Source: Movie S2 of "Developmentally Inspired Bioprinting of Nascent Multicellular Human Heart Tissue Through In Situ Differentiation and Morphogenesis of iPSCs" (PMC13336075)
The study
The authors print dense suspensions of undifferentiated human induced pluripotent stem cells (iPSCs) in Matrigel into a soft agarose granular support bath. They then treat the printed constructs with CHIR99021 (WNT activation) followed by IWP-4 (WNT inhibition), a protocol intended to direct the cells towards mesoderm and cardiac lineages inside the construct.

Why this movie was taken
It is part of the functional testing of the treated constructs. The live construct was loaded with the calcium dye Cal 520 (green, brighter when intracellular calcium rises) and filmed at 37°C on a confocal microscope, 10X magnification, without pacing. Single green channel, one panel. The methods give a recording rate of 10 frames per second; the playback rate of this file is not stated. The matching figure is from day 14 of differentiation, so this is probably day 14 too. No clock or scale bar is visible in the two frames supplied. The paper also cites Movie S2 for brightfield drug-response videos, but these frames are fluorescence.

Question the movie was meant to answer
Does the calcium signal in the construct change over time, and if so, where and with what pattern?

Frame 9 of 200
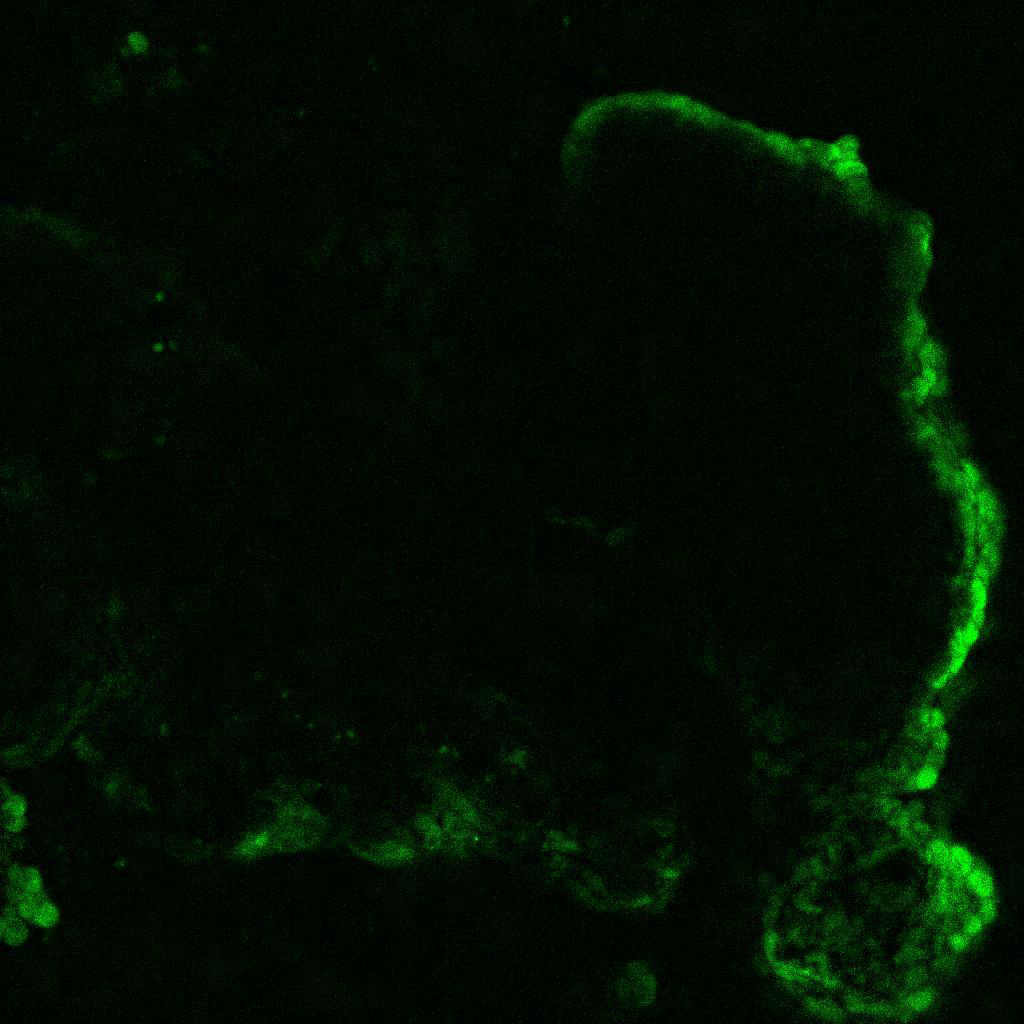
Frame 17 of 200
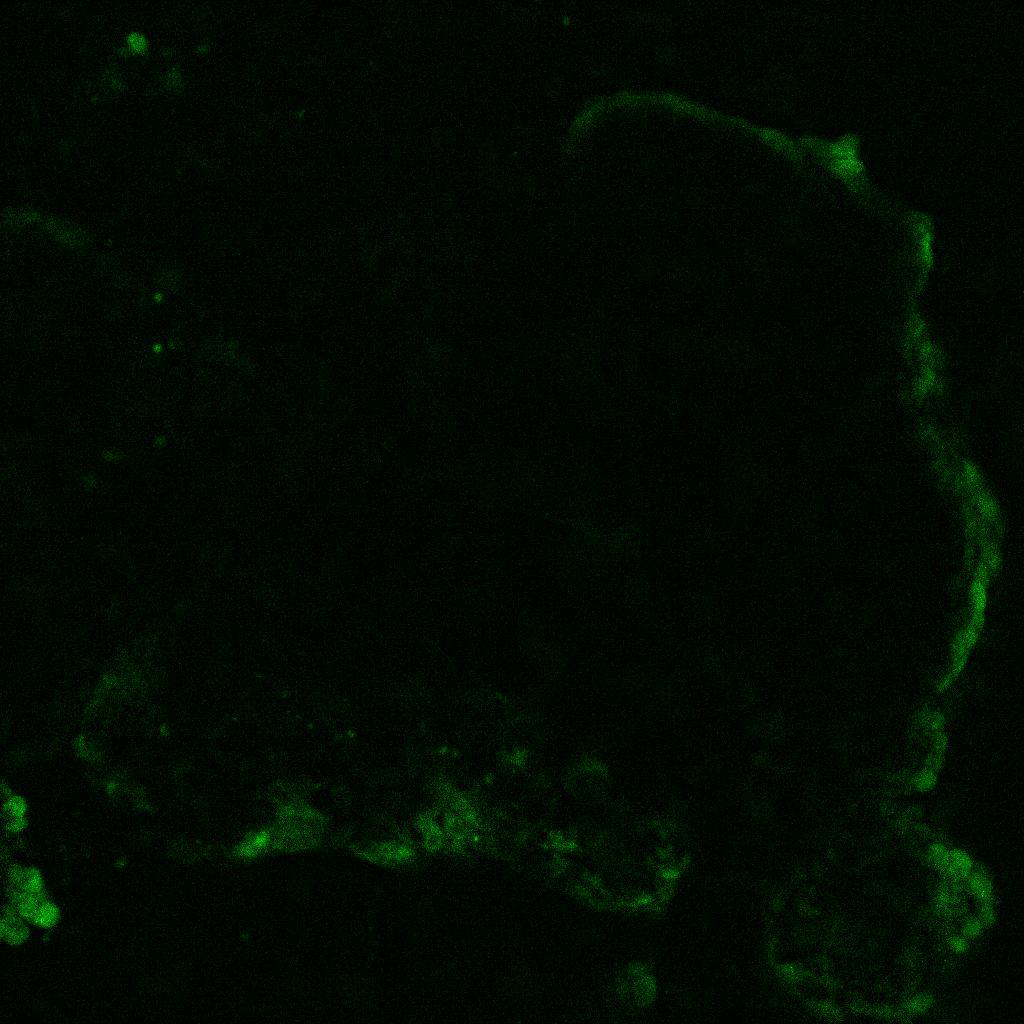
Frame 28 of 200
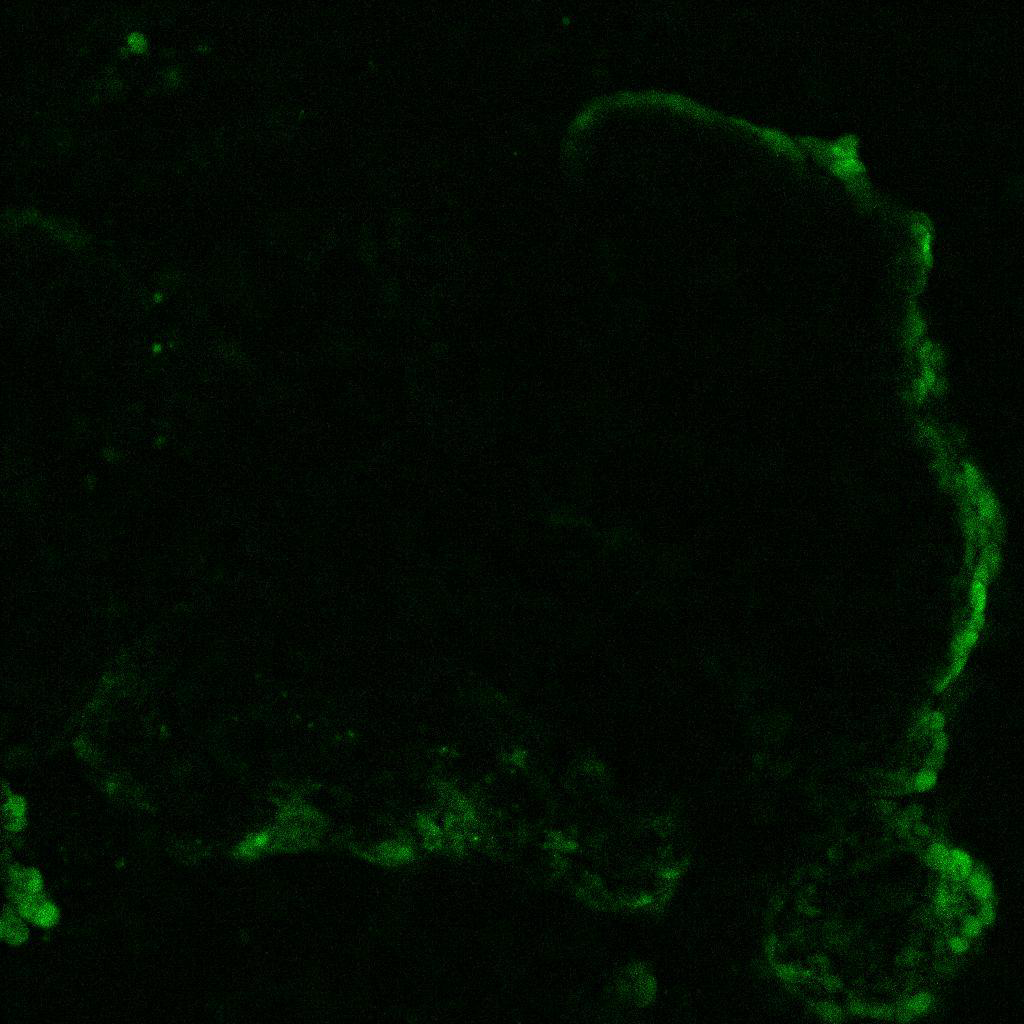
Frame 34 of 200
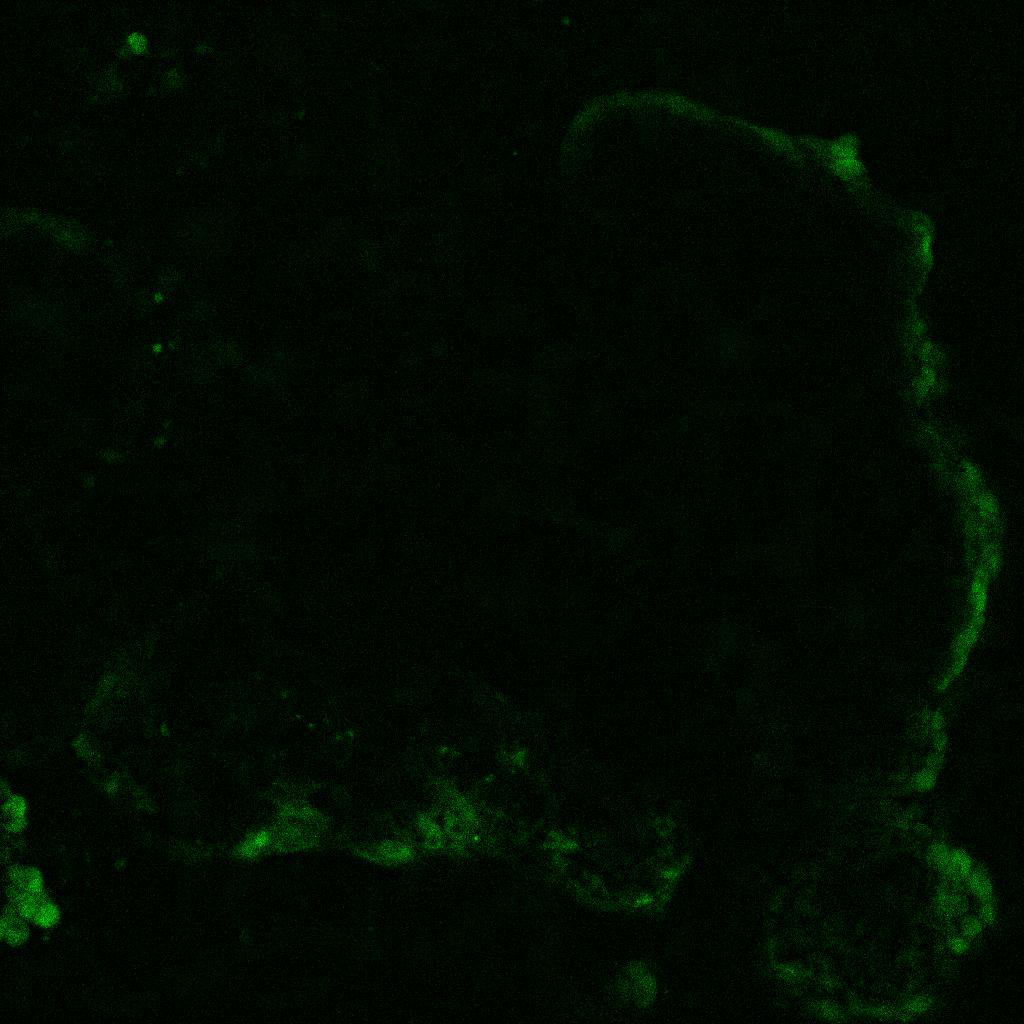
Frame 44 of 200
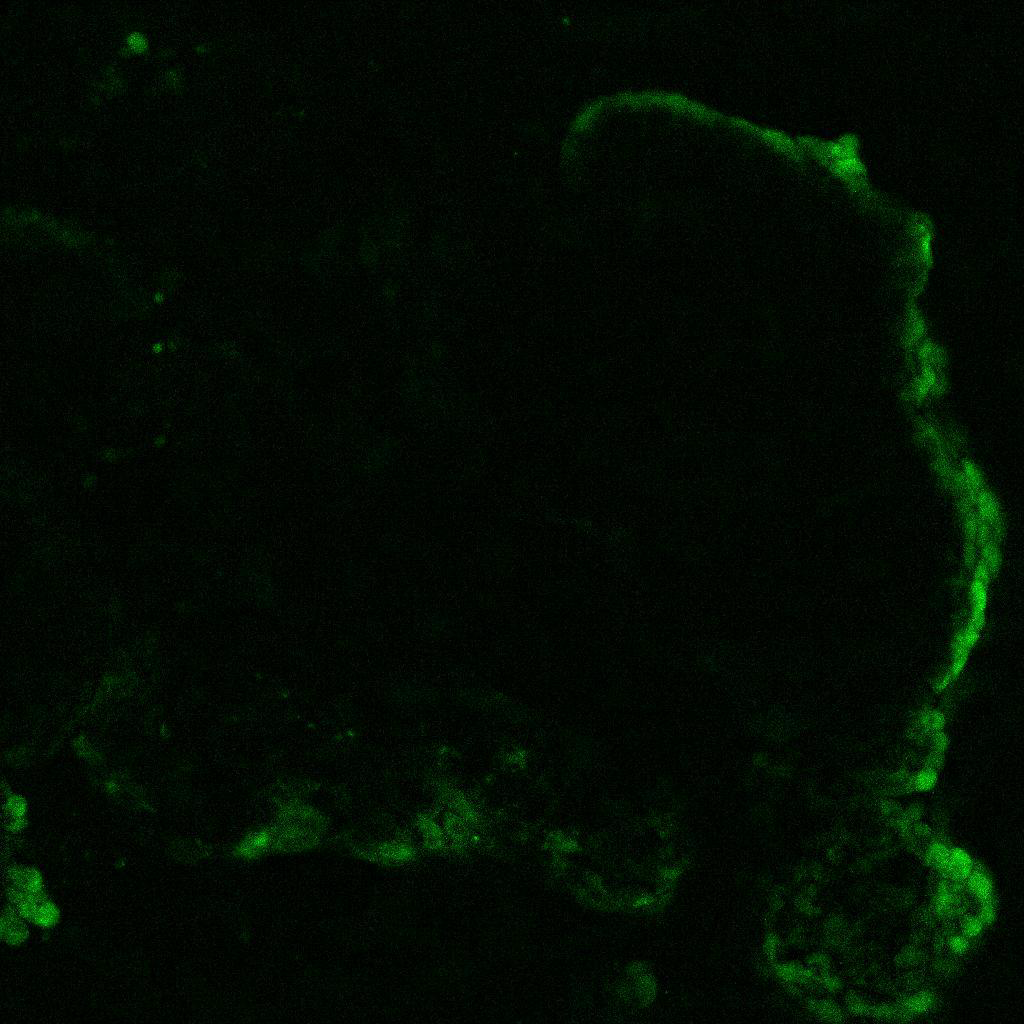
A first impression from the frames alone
A second, faster oscillator beats beside the main tissue and is not captured by it. Seen: this profile flashes 18 times between frames 6 and 182, about every 10.4 frames, while the wall fires about every 16. Its flashes fall early, midway and late in the wall's cycle, and the cup below it neither moves nor brightens with them. In several flashes (17, 100, 182) it looks like a ring or cap wider than one wall cell, so a small cluster is more likely than one cell. Established: gap-junction-coupled excitable cells are normally captured by the faster site, so two persistent rates imply absent or very weak coupling. Inference: an isolated cardiomyocyte islet is the simplest reading, but another oscillating cell type or a cluster above or below the plane is possible. The faster islet sits only a few cell widths from the slower tissue without driving it.

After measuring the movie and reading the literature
Small separate islet beats faster than main tissue
In one movie of printed heart tissue, a small round patch shows calcium beats about one and a half times as often as the main tissue and keeps its own time, with no visible beating in the tissue between them.

What was not tested comes first: no marker, pacing, gap-junction block or z-stack exists for this site, and the source figure with calcium traces could not be opened. Cause and cell identity are therefore inferred.

What is seen is firm, in one patch of one movie. A slowly beating wall lines the construct, and near the lower border a small round profile flashes on its own. The first reader's 18 flashes are all there, plus one at frame 196, each 4.6-5.6 robust SD above background; controls gave none.

The file's order needs correcting. Frame 187 to 188 is a jump and frame 200 joins frame 1 smoothly, so the movie looks like a rotated loop, and the extra wall beat near frame 190 is the join. In restored order, 19 islet beats come every 10.3 frames and 13 wall beats every 16.2, about 0.97 and 0.62 Hz at the stated 10 fps. Frames 1-187 alone give the same rates.

The rhythms look independent within 20 s. Islet beats spread evenly through the wall cycle (R=0.05), and neither rhythm's intervals depend detectably on the other (p=0.35 and 0.52). Simulations say a 1.5-frame effect would be found 95% of the time, a 0.5-frame effect only 29%. One result points the other way: a 5:8 relation has p=0.022, though not after correction for five ratios, and it drifts. Weak coupling is not excluded.

The islet's transient is shorter, about 370 against 690 ms. Motion through focus is unlikely: neighbouring tissue stays still at flashes, yet the same measure detects the tug of each wall beat.

The interpretation is partly supported. Two rates do imply absent or weak coupling. But the beating wall is about 146 px away, some three islet diameters, and 6 of 6 positions between show no wall-beat response. Separation by non-beating tissue explains the finding without a failed capture, though poorly loaded cells or an out-of-plane bridge remain possible. Nor must the faster site win: attached clusters can settle on a slower rhythm (PMC8178324).

The paper's text describes rhythmic activity 'across' constructs and no second rate; it does report diffuse Cx43. The only other movie, brightfield S1, gives no clean test. Independently beating areas in one field are already published (PMC4735644). This is a measured new instance of a familiar immaturity. In this movie at least, regional traces should not be pooled as one rhythm.

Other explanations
1. Some residual coupling, or a conducting path out of plane with block: about 20%. For: 5:8 p=0.022 uncorrected. Against: uniform phase, null interval tests.
2. Non-cardiac oscillator (neural, smooth muscle, interstitial-like): about 12%. Against: regular cardiac-like short transients. No marker excludes it.
3. Tissue moving through focus: about 2%. Against: no local displacement at flashes, while the same measure finds wall-beat motion.
4. Noise, reflection or flicker: <1%. Controls 0 events, single confined patch.
5. Splice: <1%. The splice is real, but rates and phase are unchanged using frames 1-187 alone.
6. One large cell instead of a cluster (compatible with the best explanation): about 30%. Profile 33-44 px against 25-30 px isolated cells (by eye). The arc's right side decays slightly slower (0.69 against 0.54-0.62 after one frame), which does not decide it.
Rivals 1, 2 and 6 may overlap.

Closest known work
Nearest opened: PMC4735644 (passages), Eng 2016. Fig 2a legend: fractional area change in human stem cell-derived cardiac preparations, 'two independently beating areas within the same field of view'. Same: independent areas in one view. Differs: contraction not calcium, no bioprinted in situ construct. Left as new: only the instance here, with calcium timing, phase tests, duration difference and an unresponsive gap.
PMC8178324 (passages opened): two clusters with different intervals synchronise on attachment, to an interval longer than either, and recover on separation. Same: separated clusters keep own rates. Differs: deliberate contact. It weakens the premise that the faster site normally captures.
PMC7368005 (abstract opening only): hESC-CMs contain nodal-like cells that contract faster than working-type cells. Differs: no map of neighbouring foci seen.
PMC3123623 (abstract opening only): fibroblasts slow propagation between myocyte networks on a chip. Differs: small engineered chains.

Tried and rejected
Other islet-following sites: none. Search for further oscillators by residual skew: noise spikes or wall leftovers only; this search was not calibrated by re-finding the islet without its template. Focus motion rejected. Wall beat at 186/192 as arrhythmia rejected: splice. Locking tests: 5:8 nominally p=0.022, others null. Movie S1 spectra suggested two frequencies, but regional traces show one dominant rhythm and a second component with variable delay and misses, not clean independent rates. Figure images unavailable.

